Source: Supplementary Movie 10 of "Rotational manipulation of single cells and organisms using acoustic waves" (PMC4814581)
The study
The authors build a single-layer PDMS microchannel (120 µm wide, 100 µm deep) on glass, with rectangular cavities in the sidewall that trap air microbubbles. A piezoelectric transducer on the glass makes the bubbles oscillate. They test how the sound-driven bubbles act on microparticles, HeLa cells and C. elegans.

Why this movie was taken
It is part of the tests on whole animals. A fourth-larval-stage (L4) C. elegans, anaesthetised with levamisole, lies in the channel next to three trapped bubbles. The worms in these tests are described as wild type. The transducer is driven by a continuous sine wave at about 92.2 kHz and 20 V peak-to-peak; the paper does not say whether the drive is already on in the first frame. The view is transmitted light from above, with no fluorescent marker. Blue arrows mark x (along the channel) and y (across it). The printed clock runs from 0.000 to 0.400 s over 101 frames, about 4 ms apart. Scale bar 100 µm.

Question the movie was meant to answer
What happens to the position and orientation of an anaesthetised worm while the neighbouring bubbles are driven continuously?

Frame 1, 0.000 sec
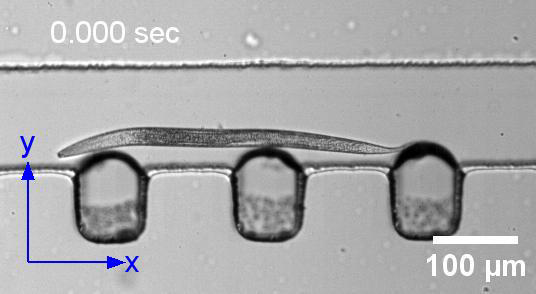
The animal is a levamisole-anaesthetised C. elegans larva, so whatever moves it next should come from outside its neuromuscular system. Normally a worm swims by contracting dorsal and ventral body-wall muscles alternately against a pressurised body and elastic cuticle. Levamisole opens nicotinic acetylcholine receptors on those muscles, so they stay contracted and the bending waves stop. The worm becomes a fairly stiff, passive rod.

It lies lengthwise in the channel, spanning three trapped air bubbles whose caps bulge into the fluid. It has a shallow, smooth arch rather than the waves of a swimmer, which fits paralysis, though one frame cannot prove it. The whip-like taper ending at the third bubble is the tail; the blunter, paler end by the first is probably the head. The dark granular trunk is mainly intestine, whose granules scatter light. The body spans about 400 µm, short for a typical L4; levamisole contraction may account for part of that.

Driven bubbles generate microstreaming and acoustic radiation forces. The test is whether these can shift or rotate a whole animal, including about its long axis, which would show as internal landmarks changing position across the body. The trunk passes close to the middle bubble, but this frame cannot tell whether the drive is on.

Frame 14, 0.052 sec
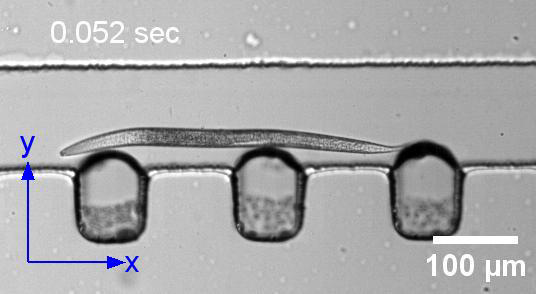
The paralysed worm holds its position and its roll angle, although the fluid around it is already moving. Its outline and shallow arch do not change, the head tip stays within 1-2 µm, and the tail stays beside the third bubble. A pale streak at the edge facing the middle bubble, probably gonad or body cavity beside the gut, keeps the same place and strength throughout. It therefore serves as a fixed landmark: any large roll would carry it across the body or out of view. The granular pattern flickers between frames, but its averaged appearance is stable, so the flicker is mostly imaging noise. No bending wave travels along the body, as expected under levamisole.

Small particles in the fluid change place within milliseconds, and one faint particle follows a curved path on the channel side of the worm. This suggests bubble-driven streaming and a drive that is already on. Near 0.048 s the far rim of the third bubble moves outward by about 1 µm, so that bubble's size or oscillation is probably changing too. Streaming or radiation forces may be holding the animal against the bubbles, but for now they exert too little net torque to turn it visibly.

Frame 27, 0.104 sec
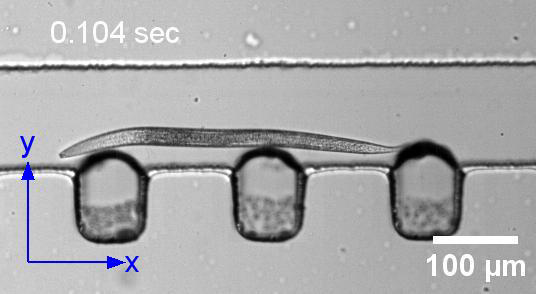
The paralysed worm still holds its place over the bubbles, with at most a slight roll. The pale streak beside the gut near the middle bubble stays where it was and dims by roughly a third from about 0.084 s, without disappearing. At about the same time, fine pale lines parallel to the body become clearer near the trunk's edges, perhaps boundaries between intestine and body wall. Together these changes fit a turn of only a few degrees, though a small tilt or focus change would look the same.

The head tip moves by only 1-2 µm, the tail stays beside the third bubble, and the arch keeps facing the same way. A curved, fairly stiff rod would swing its bend around during a large roll, so a large roll is ruled out here. No bending wave travels along the body, so muscle still contributes nothing visible. Particles keep changing place in the fluid, so streaming continues around an animal that is trapped more than it is turned.

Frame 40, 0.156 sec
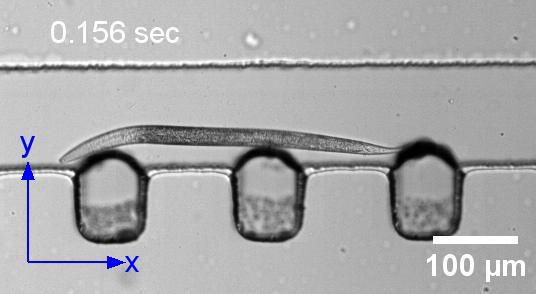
The worm makes its first clear movement, a small step at about 0.116-0.128 s: it probably rolls by a modest angle, and its head end swings toward the channel wall beside the first bubble. The tip moves roughly 5-6 µm within about 8 ms and then almost stops, while the trunk just behind it rises only a few micrometres and the tail stays at the third bubble. The arch therefore looks deeper toward the front. A stiff, bent body would look this way if rolling brought its plane of curvature into view, but streaming or radiation force pulling the head toward the bubble could also bend it passively.

In the same few frames the pale streak near the middle bubble and the fine lengthwise lines disappear, leaving more uniform intestinal granules. The head interior becomes paler and its dark tip fades, as expected if the head tilts relative to the focal plane. Landmarks and apparent curvature changing together favour a real roll. The far rim of the third bubble also moves outward by about 1 µm, so a change in bubble oscillation may have triggered the step.

The bend stays in the front part and does not travel backward, so swimming remains unlikely. The paler region ahead of the granules is probably the pharynx, which supports calling this end the head.

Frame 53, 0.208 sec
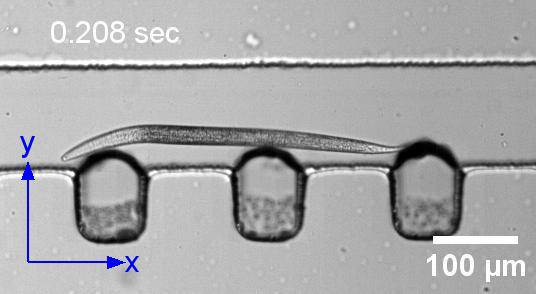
The paralysed worm keeps almost the same pose, and its roll probably changes only by small angles. The swing of its head toward the wall has stopped and slightly reversed: the tip levels off and then lifts by roughly 2-3 µm, and the tail stays at the third bubble, so the animal holds its place along the channel. A steady pull on the head alone would not explain this reversal; a bent body turning slightly, or a shifting balance between streaming and radiation forces, could.

Inside, the anterior region, probably the pharynx, becomes a little paler and stands out more sharply from the dark intestine. In the front trunk, fine lengthwise lines reappear and give way to broken pale streaks near the midline, perhaps the gut lumen or the boundary between gut and gonad. These changes build over tens of milliseconds without a travelling bend, favouring slight passive roll or tilt over muscle activity. The front bend stays as deep as before, to within a few micrometres, so the worm has not turned over. A slight focus change could contribute.

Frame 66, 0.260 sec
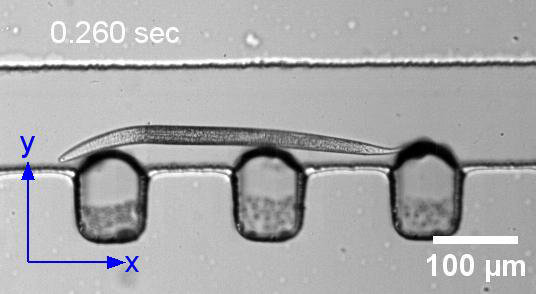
The paralysed worm stays trapped in nearly the same pose, probably rocking or creeping by a small roll angle, and its head end dips again toward the wall beside the first bubble. The slight lift seen earlier reverses: the tip moves a few micrometres forward and wallward, while the tail stays at the third bubble.

Inside the front trunk, the broken pale streaks give way to speckled intestinal granules, then to fine lengthwise lines. Similar lines came and went earlier, as expected if a boundary between gut and body wall tilts in and out of view. Because the front bend keeps facing the wall at nearly constant depth, these returns cannot be complete turns: the kinked front would have to swing to the other side and back, and it does not.

No bend travels along the body, so muscle-driven swimming remains unlikely. A small particle appears beside the trunk within one frame, consistent with continuing streaming. The flow therefore moves particles freely while the much larger worm stays held against the bubbles.

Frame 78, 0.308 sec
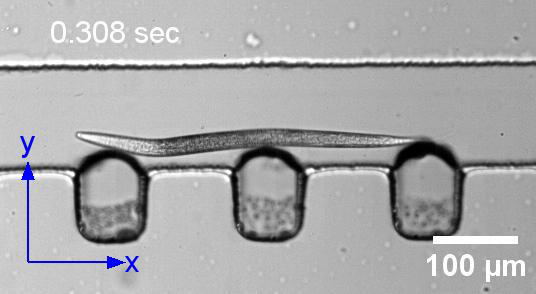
The paralysed worm makes its first large reorientation: its front bend flips to the opposite side, probably because the body rolls abruptly by about half a turn. For some 40 ms it barely moves, with its head beside the wall. Within the next 8 ms the head tip swings about 30 µm away from the wall, while the trunk behind the pharynx drops toward it. In the second half of this swing the body also shifts roughly 25 µm tailward, bringing the tail onto the third bubble's cap.

The head interior brightens strongly from about 0.296 s and stays bright through the swing, as expected if the head leaves the focal plane on one side. The kinked front therefore probably swings through depth, as in a roll, and does not simply bend across the field. The bend stays near the probable pharynx-intestine boundary, as expected if a stiff, curved body turns over. The trunk still arches over the middle bubble, so it probably also flexes passively. Swimming worms need hundreds of milliseconds per stroke, so muscle is an unlikely cause.

The pause then flip suggests that torque overcame resistance from bubble contact or radiation forces. Either resistance gave way or the streaming itself changed, and the pose alone cannot tell which. The direction of this turn remains unresolved.

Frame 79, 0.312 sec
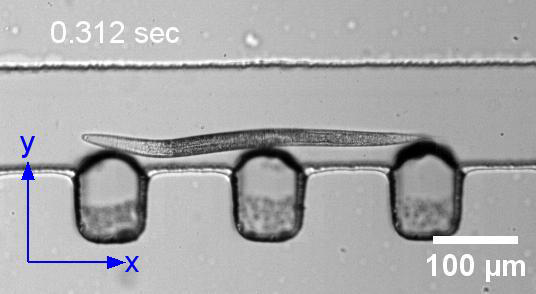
The paralysed worm is still rolling onward after its flip, and inner tissues come into view at mid-body within a single 4 ms step. A pale, lens-shaped area with a clear border appears in the trunk on the side facing the middle bubble, and fine lengthwise lines sharpen in the front trunk. The pale area is probably gonad, perhaps with the developing vulva, which lies at mid-body in L4 larvae. In the same step the head interior goes from very bright to dull grey while the head stays on the side away from the wall. The head has therefore probably crossed the focal plane, which a roll past the halfway pose would produce.

The front bend keeps its new direction while these tissues change. The head tip moves about 7 µm tailward and slightly back toward the wall, while the tail stays over the third bubble. The probable pharynx-intestine boundary shifts tailward by a similar amount, so most of this is sliding of the whole body. Four milliseconds is too short for a swimming stroke, so streaming or radiation forces remain the likely drivers.

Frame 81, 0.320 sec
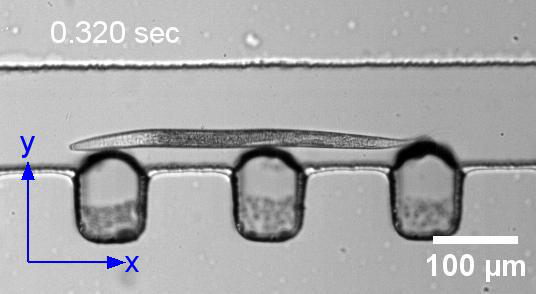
The paralysed worm flips its front bend back toward the original side, probably by rolling through the rest of a full turn. Over the first 4 ms the bend only becomes shallower. In the next 4 ms the head tip drops about 11 µm toward the wall, while the trunk behind the probable pharynx rises by a similar amount.

The head interior is dull grey during this return, whereas it was very bright on the way out. The head therefore probably comes back on the other side of the focal plane. Simple rocking would retrace the same side, so a turn carried on in one sense explains this better, although one cycle is weak proof.

The head tip also advances about 10-15 µm and the pharynx-intestine boundary follows, undoing part of the earlier tailward shift. Sliding therefore seems to go with rolling. At mid-body the pale lens-shaped area fades, then a thin pale streak appears along the edge facing the middle bubble, much like the one seen early on, as expected if the same face returns. The flipped pose lasted only about 10 ms. Such fast turning still points to streaming or radiation forces.

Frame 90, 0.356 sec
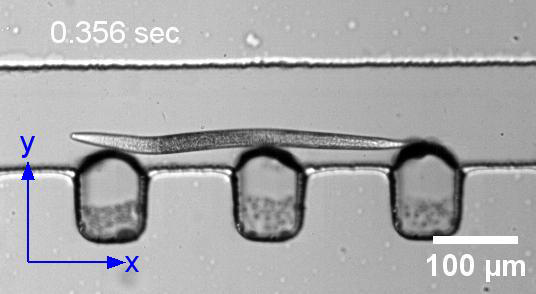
The paralysed worm now spins about its long axis, probably in one direction, at roughly one turn every 12-20 ms. Its front bend has the head nearest the wall at 0.324 s, away from it at 0.328-0.332 s, nearly straight at 0.336 s, toward at 0.340 s, away at 0.344 s, straight at 0.348 s, toward at 0.352 s and away again at 0.356 s. On the outward swing the head tip jumps 22-28 µm within a single 4 ms step. Healthy worms swim at about 2 strokes per second, so muscle cannot explain this.

The order of appearances repeats. The head interior is very bright as the head swings away from the wall, then grey as it returns, and a thin pale streak beside the middle bubble shows on the returns. The head therefore seems to pass one side of the focal plane going out and the other coming back. A kinked body carried round in full turns would do this; half-turn rocking would retrace the same side both ways. With only three to five frames per turn, the absolute sense of rotation stays unknown.

The bend stays at the probable pharynx-intestine boundary, like a fixed kink, while the trunk still arches over the middle bubble and must flex passively. The body slides back and forth by 10-15 µm per step, but the tail stays near the third bubble. Repeated turns need continuing energy input, probably from streaming torque. At 0.340 s the middle bubble's cap also changes outline on its tailward shoulder, so the bubbles' own motion is not constant.

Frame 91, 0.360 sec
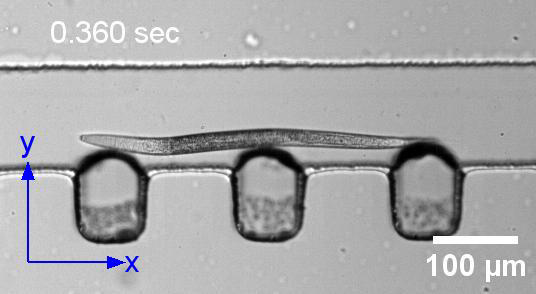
The paralysed worm slides tailward as a unit while its front bend stays in the flipped pose, head away from the wall, and it keeps rolling as it slides. In this 4 ms step the head tip and the pharynx-intestine boundary move about 10-15 µm tailward, and the tail reaches further over the third bubble's cap. Because both ends move the same way, this is mostly real sliding and not the head tilting out of the image plane.

The head interior goes from very bright to dark, with a dark tip, although the head keeps its distance from the wall. The head has probably crossed the focal plane, as it did at 0.312 and 0.332 s in the same pose. Inside the trunk, a rounded granular pattern ahead of the middle bubble gives way to fine lengthwise lines, which also fits continued roll. Each head-away pose so far has gone from bright to dark and never the reverse, so turning on in one sense is more likely than rocking.

The tailward slide again accompanies the head-away pose, as at the first flip. Perhaps a bent body turning in uneven streaming is pushed along its axis at certain roll angles.

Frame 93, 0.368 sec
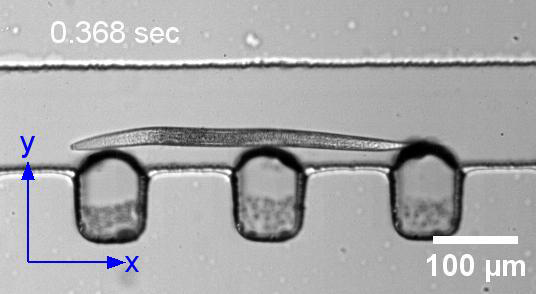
The paralysed worm completes another half-cycle, probably by rolling about half a turn, as its front bend swings back to the head-toward-wall pose. At 0.364 s the front body looks almost straight. By 0.368 s the head tip has dropped about 11 µm toward the wall, while the trunk behind the probable pharynx has risen by a similar amount. A stiff kink carried around by the roll would look straight when it points along the line of sight. The head interior stays dark through this return, although it was very bright on the outward swing, so passive unbending in the image plane is less likely.

The head tip and the pharynx-intestine boundary both slide about 10 µm headward, mostly in the first 4 ms, and the tail draws back from over the third bubble. This undoes the previous slide and strengthens the link between roll angle and axial position. Pale lengthwise streaks then appear near both edges of the front trunk, perhaps boundaries between gut and body wall turning into view.

The previous head-toward pose was at 0.352 s, so the cycle remains near 16 ms, consistent with sustained streaming torque. The sequence again fits turning on in the same sense, whose absolute direction cannot be read from this view.

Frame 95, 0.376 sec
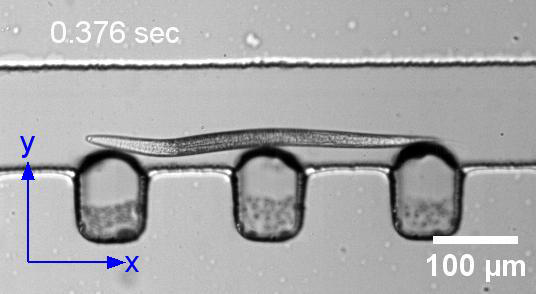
The paralysed worm flips into its head-away pose again, probably through another half-turn of roll. Over the first 4 ms the trunk only straightens slightly, and the head tip draws tailward about 5 µm while the pharynx-intestine boundary hardly moves. The head may be tilting out of the image plane as the kink turns. In the next 4 ms the tip swings about 8-10 µm away from the wall, the trunk behind the probable pharynx drops by about 10 µm, and the boundary slides tailward by nearly 20 µm. The tail extends over the third bubble's cap, so this second step is mainly real sliding.

Fine lengthwise lines replace the speckled granules in the front trunk, as in the head-away poses at 0.312 and 0.360 s. A similar side of the gut therefore probably faces the viewer each time, supporting repeated roll over focus drift. The dark head interior turns pale before and during the outward swing, as on every outward swing so far. The last such pose began at 0.356 s, so this cycle takes about 20 ms. The repeated order of pale on the way out and dark on the way back favours full turns over half-turn rocking.

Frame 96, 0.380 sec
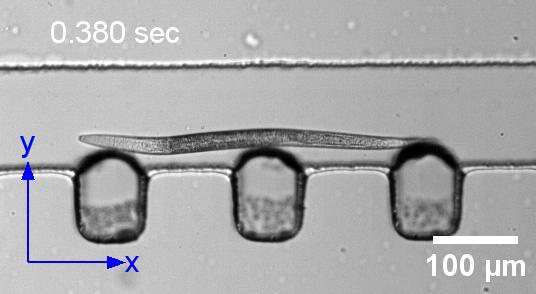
The paralysed worm slides back headward while its front bend is still in the head-away pose, as the roll carries its head on through the focal plane. The head tip and the pharynx-intestine boundary both advance about 8-11 µm in this 4 ms step and the tail draws back from over the third bubble, so this is mostly real sliding, not a change in head tilt. The bend only becomes shallower: the trunk behind the probable pharynx rises about 2-3 µm, while the head tip keeps its distance from the wall.

Speckled granules replace the fine lengthwise lines at the front of the intestine, and the pharynx region becomes greyer and more even, as expected if another side of the body is turning into view. The same darkening in the head-away pose occurred at 0.312, 0.332 and 0.360 s, so it belongs to the turning cycle and is not a drift in focus.

The slide starts before the bend reverses, so axial position follows bend direction only loosely. Uneven streaming probably drives both. The repeated order again favours turning on in one sense.

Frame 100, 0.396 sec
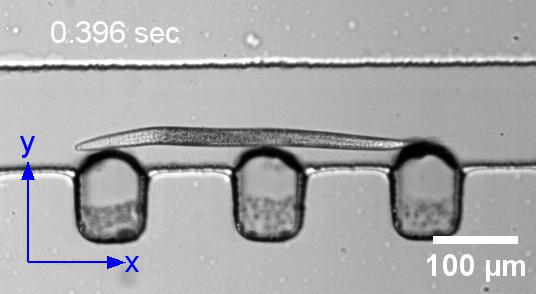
The paralysed worm completes another half-cycle, probably by rolling about half a turn, but more slowly than before. Its front body passes through a nearly straight pose at 0.384 s, then bends with the head toward the wall by 0.392 s. The head tip drops about 10 µm overall while the trunk behind the probable pharynx rises similarly. The body slides roughly 10 µm headward in the first 8 ms, then the tip draws back a few micrometres as the bend deepens.

A pale streak, probably gonad, shows at mid-body on the side facing the middle bubble at 0.384-0.392 s, then fades. A similar streak accompanied the earlier returns toward the wall, at 0.320, 0.336, 0.348 and 0.364 s, so the same face probably comes round each time. The head interior is dark until 0.392 s and pales by 0.396 s, again in the order seen in earlier turns. The trunk also flattens over the middle bubble, showing passive flexing.

Fine lengthwise lines appear at 0.388 s, before the head-toward pose, so they do not mark one face of the gut alone. The slower half-cycle shows that torque or resistance varies. The sequence fits the later part of another full turn better than rocking.

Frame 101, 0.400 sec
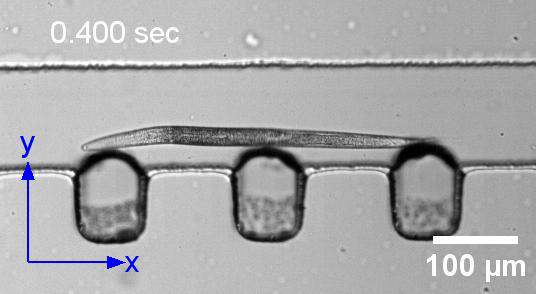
The paralysed worm slides tailward again while its front bend still holds the head-toward-wall pose, probably early in the next part of its roll. The head tip and the probable pharynx-intestine boundary both shift about 6-8 µm in this 4 ms step, and the tail reaches further over the third bubble's cap, so this is mostly real sliding. At 0.380 s the headward slide likewise began before the bend reversed, so axial motion can lead the flip in either direction. Uneven streaming around the three bubbles probably drives both.

Inside the front trunk, broken pale streaks appear near the midline, perhaps gut lumen or the gut-gonad boundary, while a thin line along the edge facing the middle bubble fades. This fits continued roll, but one step cannot show that the line crossed the body.

The movie ends with the animal still held beside the bubbles, reorienting repeatedly without muscle-like waves. The repeated order of head appearance and pale streak makes full turns in one sense likely, though the absolute direction stays unknown. This last turn is slower and has not yet brought the head away from the wall again.

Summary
A levamisole-paralysed *C. elegans* lies along three trapped bubbles as a stiff but bendable rod, so its movement should come from outside its muscles. No travelling body wave appears. Driven bubbles are known to produce microstreaming and radiation forces, and small particles change place in the fluid from early on, one along a curved path, so streaming is the probable driver.

From 0.000 to about 0.300 s the worm is mainly held. It barely changes until 0.116 s, makes one small step at 0.116-0.128 s in which the head moves 5-6 µm and a mid-body streak disappears, and then only tilts slightly. Between 0.300 and 0.308 s the front bend flips to the opposite side. The worm then spins about its long axis: the head swings away from the wall at 0.308, 0.328, 0.344, 0.356 and 0.376 s, about 17 ms per turn on average, or roughly 60 turns per second. The next turn is slower and unfinished at 0.400 s.

The trunk flexes passively over the middle bubble throughout. The body also slides back and forth, ending roughly 30 µm tailward of its start.

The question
The worm stays beside the bubbles with its long axis along the channel, but is first held and then rolled about that axis. Position is clear: comparing 0.000 and 0.400 s shows a tailward shift of about 30 µm and no end-over-end turn. Reorientation is also clear from the repeated reversals of the front bend.

Full turns in one sense are the best reading, with about four completed between 0.308 and 0.376 s. The head interior is bright as the head swings away from the wall and dark as it returns, and a pale mid-body streak shows on the returns. The head thus seems to pass opposite sides of the focal plane, while rocking would retrace one side. Another worm recorded in the same study beside similar bubbles shows internal landmarks crossing the body in a fixed, repeating order, as full rotation should. Here no single landmark could be followed right round, three to five frames per turn leave faster turning possible, and the absolute direction is unknown. With no drive-off period, the cause remains an inference.

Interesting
First, the worm is held for about 0.3 s, then spins, although the fluid moves from the start. Contact with a bubble may resist until torque exceeds a threshold, or the streaming may have changed. The third bubble's rim moves by about 1 µm near 0.048 and 0.12 s and the middle bubble's cap changes at 0.340 s, so the drive or the bubbles' response may not have been constant. In related devices, changing the frequency can switch streaming from in-plane to out-of-plane (PMC8295982), and a caption in this movie series describes a worm that is first only trapped and then rotates as the frequency is swept. This movie behaves similarly, although its stated drive is a fixed frequency. Confidence is high in the change of behaviour, low in its cause. A logged drive signal, with frequency and voltage varied separately, would test it.

Second, the bend stays near the probable pharynx-intestine boundary. Tissue stiffness may change there, or levamisole contraction may have set a fixed kink. Confidence is moderate about location, low about cause. Comparing anaesthetics and imaging labelled pharynx and body-wall muscle at higher frame rates would help, and would also show the roll direction.

Third, the body slides along its axis during roll cycles, sometimes before the bend reverses. A bent body in uneven streaming may be pushed along at certain roll angles. Confidence is high in the sliding, low in the coupling. Tracking a marked vulva together with tracer beads could test it.

